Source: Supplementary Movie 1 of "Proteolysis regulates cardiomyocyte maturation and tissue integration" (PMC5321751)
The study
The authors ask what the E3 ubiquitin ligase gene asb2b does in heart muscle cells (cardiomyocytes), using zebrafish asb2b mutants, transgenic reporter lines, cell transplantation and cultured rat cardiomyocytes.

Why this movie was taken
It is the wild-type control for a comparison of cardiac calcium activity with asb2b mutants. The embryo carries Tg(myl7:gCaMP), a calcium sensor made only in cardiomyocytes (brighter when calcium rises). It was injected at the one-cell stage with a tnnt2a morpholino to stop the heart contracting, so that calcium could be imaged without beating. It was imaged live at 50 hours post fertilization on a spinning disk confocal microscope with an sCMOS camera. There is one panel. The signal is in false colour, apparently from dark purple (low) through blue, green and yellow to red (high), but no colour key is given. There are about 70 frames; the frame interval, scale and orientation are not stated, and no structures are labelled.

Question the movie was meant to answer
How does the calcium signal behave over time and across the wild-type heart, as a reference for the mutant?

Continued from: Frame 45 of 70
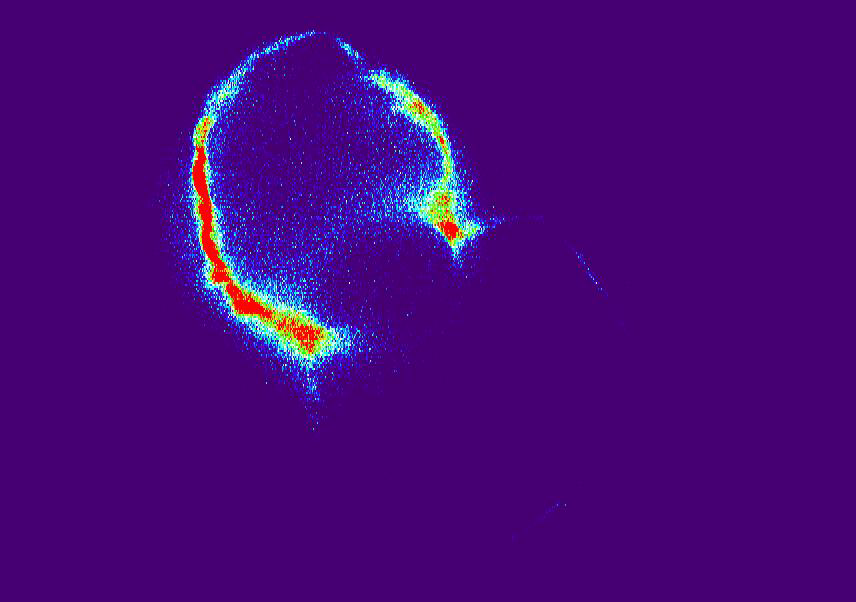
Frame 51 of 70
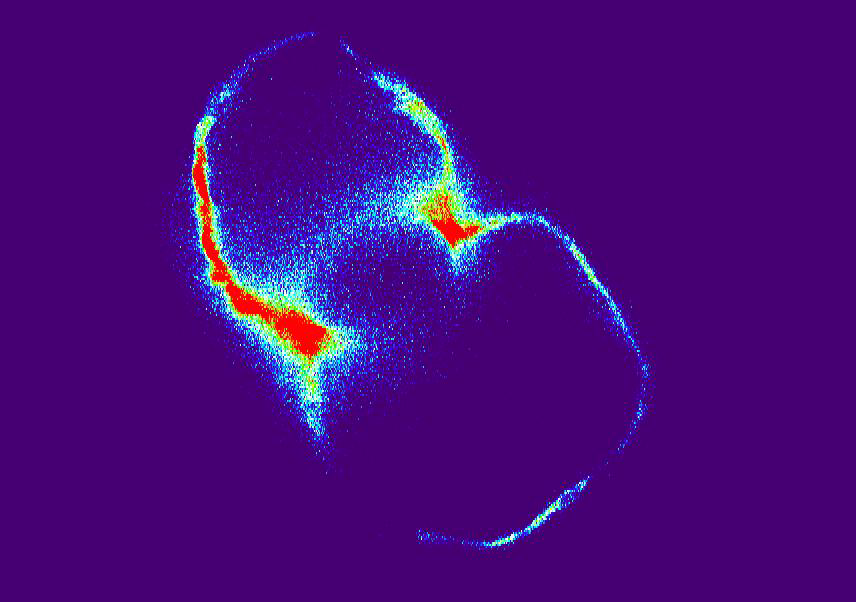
The heart starts another beat, and the ventricle's low points now show the activation order. Ventricular cardiomyocytes clear calcium until frame 47, while an outer-curve segment of the atrium begins to rise. By frame 48 most of the visible atrial wall is lit, 13 frames after the last upstroke, so pacing remains steady.

Both canal corners are lowest near frames 47–48 and climb strongly by frame 50. The middle of the long wall stays low through frames 49–50 and turns up clearly only at frame 51, when the far pole has barely risen. Because much of that wall had dropped below the display ceiling, its later turning point strengthens canal-first activation, probably carried through gap junctions.

The atrial strip beside the long-wall corner is almost dark at frame 48, then brightens through frame 51, trailing the outer curve. Slow conduction in canal-border cells fits this, although light from the brightening corner may add to it.

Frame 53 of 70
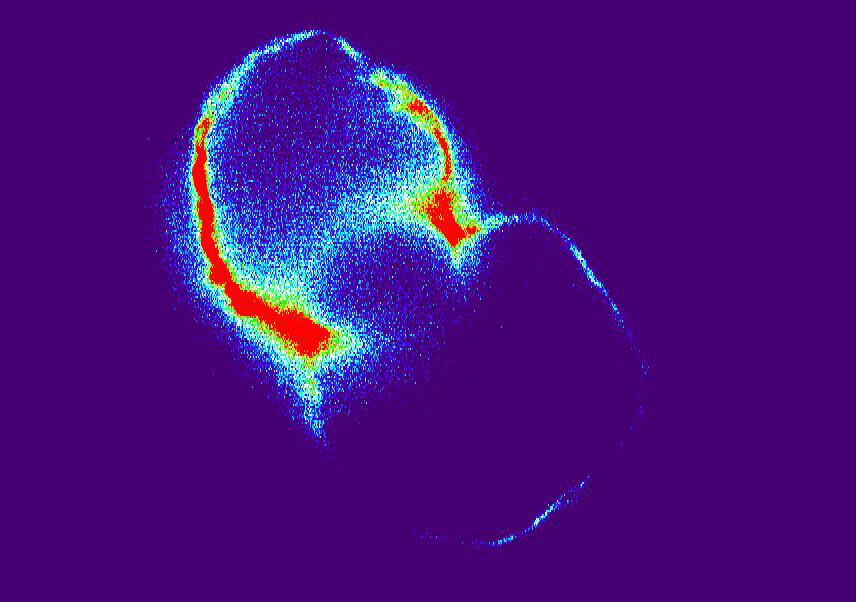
The ventricle recruits the rest of its muscle for a fourth observed time, while the atrium recovers. Ventricular gCaMP fills the last gaps along the long wall by frame 52, and its saturated stretch then lengthens toward the far pole, which closes into a continuous lit arc by frame 53. That advance looks like conduction toward the pole, but the wall thins in the same direction, so equal calcium rises could cross the display ceiling later there. The haze over the chamber body builds after the canal band, as in earlier beats.

The corner beside the opposite wall shows the two chambers in opposite phases side by side: its ventricular side fills to the top of the scale while the atrial prong joined to it shrinks. Spreading glow would brighten both, so these are probably separate transients on either side of the canal delay. The atrial strip at the other corner also shortens, again supporting its own late transient.

Frame 53 closely matches frame 40, so the 13-frame rhythm holds.

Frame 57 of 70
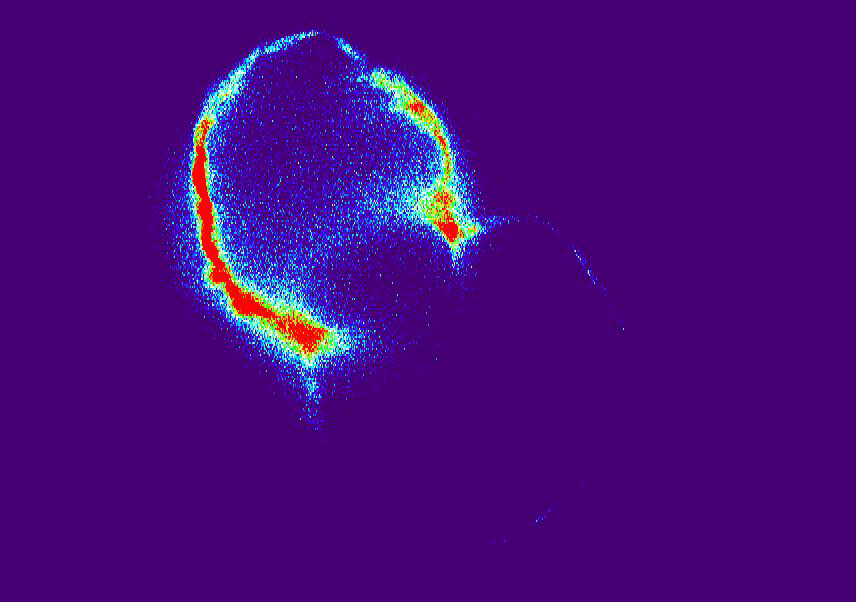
The ventricular cardiomyocytes pass their fifth observed peak and begin to recover, with muscle near the canal again ahead. Ventricular haze is strongest near frame 55, 13 frames after the last peak, although the band joining the canal corners has already lost contrast by then.

Frames 53 and 56 lie on either side of this peak and make a useful comparison. The far pole is at least as bright at frame 56 as at frame 53, whereas the canal band has already lost more than a quarter of its gCaMP signal. By frame 57 the pole has dropped too, to about two thirds of its frame 53 level, while the band is below half. Comparing each unsaturated region with itself largely removes differences in sensor amount or thickness, so this supports an earlier canal transient. Probably those cells were activated first, though faster local calcium removal could contribute.

The long wall's canal end thins and becomes mottled while its middle stays saturated. Atrial muscle, including the canal-border strip, clears to faint traces, and no new beat has started.

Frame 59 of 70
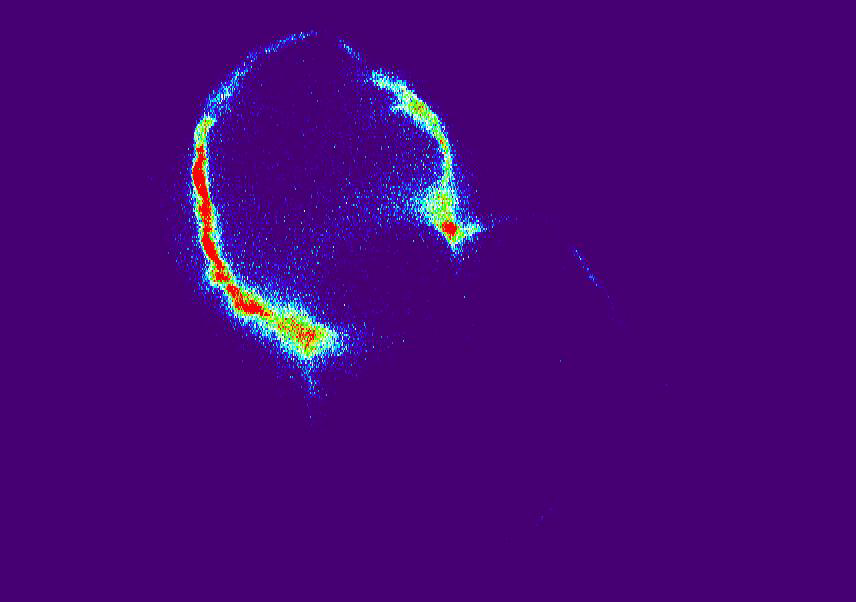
The ventricle is now in its recovery phase throughout, with cardiomyocytes from canal to pole clearing calcium together. The far pole, already falling at frame 57, now dims to a broken trace. The opposite wall loses nearly all of its top-of-scale signal, and the canal band almost disappears. Because the pole and canal band are below the display ceiling, their shared decline shows real recovery in both, with canal muscle having started earlier. The long wall's canal end drops mostly below the ceiling while its middle only narrows, which still cannot rank their rates.

No region re-brightens during this decline, so there is no visible sign of extra beats or local calcium release. In zebrafish lacking the cardiac sodium-calcium exchanger, calcium signals become chaotic (PMC4293673), so effective removal probably helps keep this rhythm orderly. Atrial muscle fades further toward the display floor, and no new upstroke has begun.

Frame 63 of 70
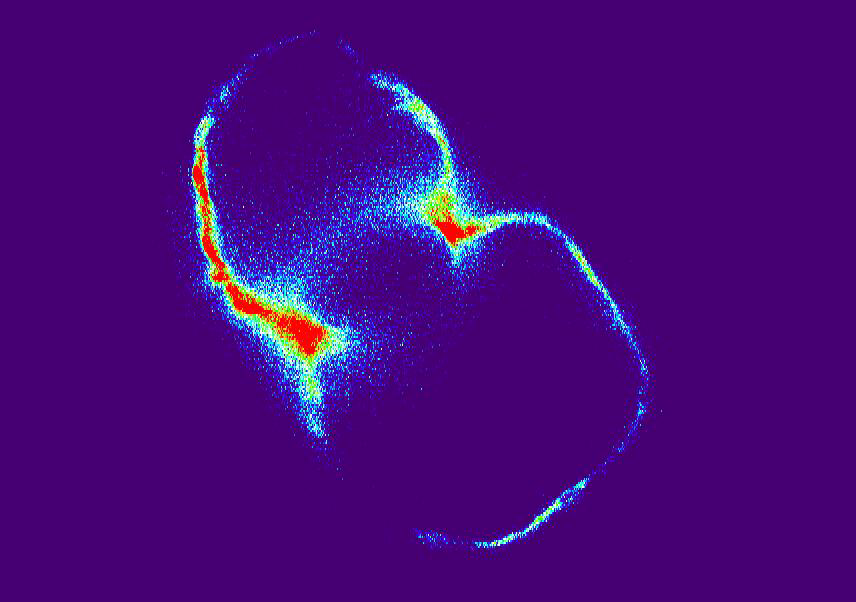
The atrium fires on schedule and the impulse reaches the canal, while the far ventricle is still finishing its previous beat. An outer-curve segment begins to rise at frame 60, and nearly the whole visible atrial wall is lit by frame 61, 13 frames after the last upstroke, as predicted. At the opposite-wall corner, the atrial prong brightens at frame 61, and the ventricular side follows clearly only at frame 63, consistent with slow conduction through the canal.

The far pole gives the cleanest contrast yet. Its gCaMP signal is lower at frame 63 than at frame 59, although both canal corners and the band joining them have risen strongly. Both pole and band lie below the display ceiling, so saturation cannot explain their opposite changes. This supports canal-first activation, with pole cells probably still removing calcium before gap-junction current reaches them.

The atrial strip beside the long-wall corner again trails the outer curve, strengthening mainly at frames 62–63, although corner glow may contribute.

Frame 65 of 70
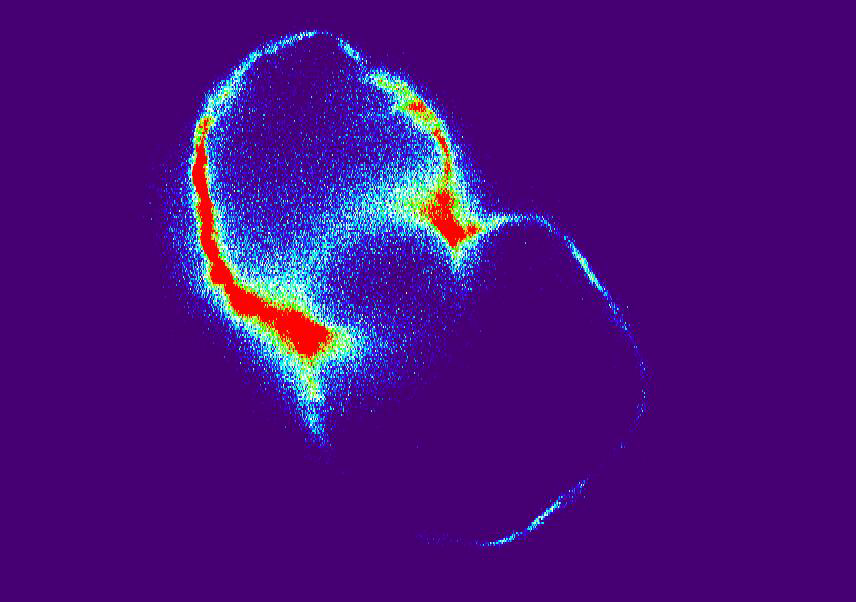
The ventricle now recruits its far muscle for the fifth observed time, and the pole's turning point falls clearly after the canal's. Pole gCaMP was still low at frame 63, with the canal corners already high. It turns up slightly at frame 64 and more strongly by frame 65, forming a nearly continuous arc. The display floor could hide the start of this rise, but the pole was still visibly losing signal until frame 62, when the corners had been rising for two frames. A delay of roughly two frames is therefore mostly a real difference in calcium timing, probably set by gap-junction conduction from the canal. Segments on both sides of the pole rise together, so activation may arrive along both walls at once, or simply too fast to resolve.

The opposite wall gains scattered saturated spots, then a streak toward the canal, while haze over the chamber body grows mainly at frame 65, after the canal band.

Atrial cardiomyocytes dim along the outer curve and far patch. The prong at the opposite-wall corner also fades as its ventricular neighbour fills, again placing the phase break at the canal.

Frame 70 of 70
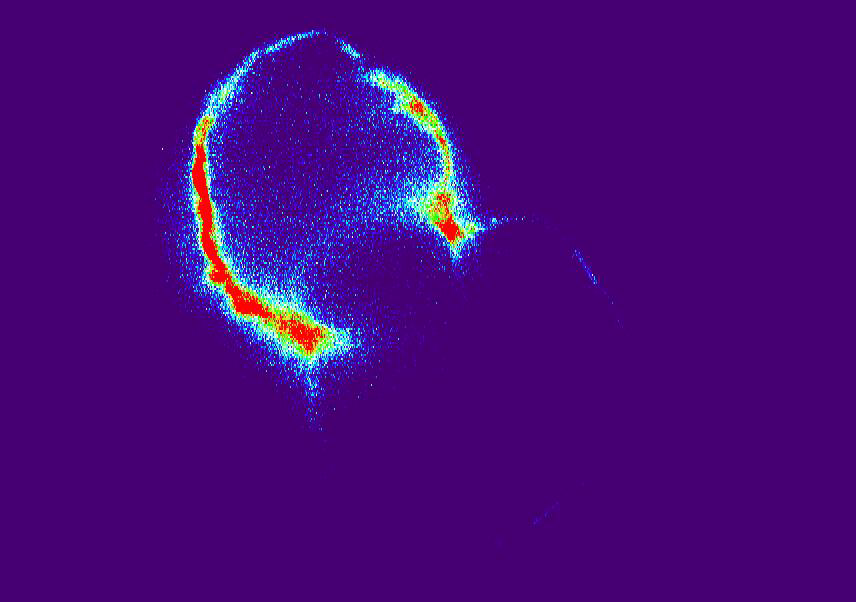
The ventricular cardiomyocytes pass their sixth observed calcium peak and start to recover, again beginning beside the canal. Far-pole and chamber-body gCaMP are strongest near frame 67, but the corner beside the opposite wall is already breaking up at frame 68 and the canal band is fading. At frame 69 the pole is still a little brighter than at frame 65, whereas the band has lost about a third of its frame 65 signal. By frame 70 that corner and the canal end of the long wall have lost much of their top-of-scale signal, and the pole is falling too. The atrium clears to faint traces.

Across the movie, wild-type muscle keeps one ventricular transient per atrial beat, 12.8 frames apart, without contraction. The ventricle rises over roughly five frames and declines over longer, as expected if channel-driven entry is faster than removal by SERCA and sodium-calcium exchange. Its upstroke takes nearly twice as long as the atrial one at matched brightness, in line with the longer ventricular rise times measured at 52 hours (PMC5747520). As a reference for asb2b mutants, rhythm, order and relative timing are sound. Ventricular amplitude is clipped by the display, and neither resting calcium nor true rates can be read without calibration and a frame interval.

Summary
In this heart, each calcium transient starts in the atrium, crosses the atrioventricular canal and then recruits the ventricle. Cardiomyocytes probably pass the action potential through gap junctions and admit calcium through L-type channels, then clear it with SERCA and sodium-calcium exchange. None of these molecules is imaged. Chamber identities are inferred from shape and activation order.

Atrial gCaMP rises near frames 9–10, 22, 35, 48 and 60–61, first along the outer curve and a little under one frame later in the far patch. The canal corners follow about two frames after the first atrial rise, near frames 11, 24, 37, 50 and 62. The far ventricular pole joins about two frames later, forming a nearly continuous arc by frames 14, 27, 40, 53 and 65. The ventricle peaks near frames 3, 16, 29, 42, 55 and 67, while the atrium recovers. Canal muscle passes its peak up to one frame before the pole, but by half-recovery their difference is no more than half a frame. The cycle lasts 12.8 frames and the walls barely move, so the rhythm persists without visible contraction.

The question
The movie answers the question clearly for rhythm and order, but only partly for amplitude and kinetics. Wild-type calcium cycles regularly, with one ventricular transient per atrial beat and no visible extra beats. Frames 9–14 show the sequence from atrium to canal to pole, and frames 60–65 show it best: the pole is still falling through frame 62 while the canal corners rise. Frames 19 and 70 look alike four cycles apart, and frames 1 and 65 five cycles apart. Saturation hides ventricular peaks, the display floor hides resting levels in dim muscle, and without calibration or a frame interval there is no absolute calcium or heart rate. One embryo cannot show what asb2b does. The companion asb2b mutant movie has the same atrium, canal, ventricle order at about 11.3 frames per cycle, but rates cannot be compared without both frame intervals.

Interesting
1. Canal muscle activates about two frames before the far pole, with the long wall in between. This agrees with canal-to-outflow spread reported at 48 hours, before outer-curve-first activation at 100 hours and apex-first activation at 2–3 weeks (PMC2430899). The order is fairly secure, but the three-dimensional path and the outflow end are not. Troponin T mutant hearts kept the immature pattern at 100 hours in that study, so silenced hearts could mislead at later stages. Fast light-sheet imaging of both silenced and beating hearts could trace the change.

2. Atrial and far-ventricular transients have similar widths at matched brightness, about four to five frames, but the atrial upstroke is nearly twice as fast and canal signal lasts longest, about six frames. Slower calcium entry in ventricular cells and a plateau-like action potential in canal cells could explain this. Confidence is good for the faster atrial upstroke, which agrees with measurements at 52 hours (PMC5747520), and moderate for canal duration, because light from both sides may mix there. Unclipped single-cell traces, with simultaneous voltage imaging, would test it.

3. One long ventricular wall stays partly at the display ceiling even near its low point (frame 36), when the pole is almost dark. It could hold more resting calcium or clear it more slowly, but thicker muscle or more sensor is as likely. Confidence in a calcium difference is low. A ratiometric sensor, or gCaMP with a myl7-driven red reference, would separate these.

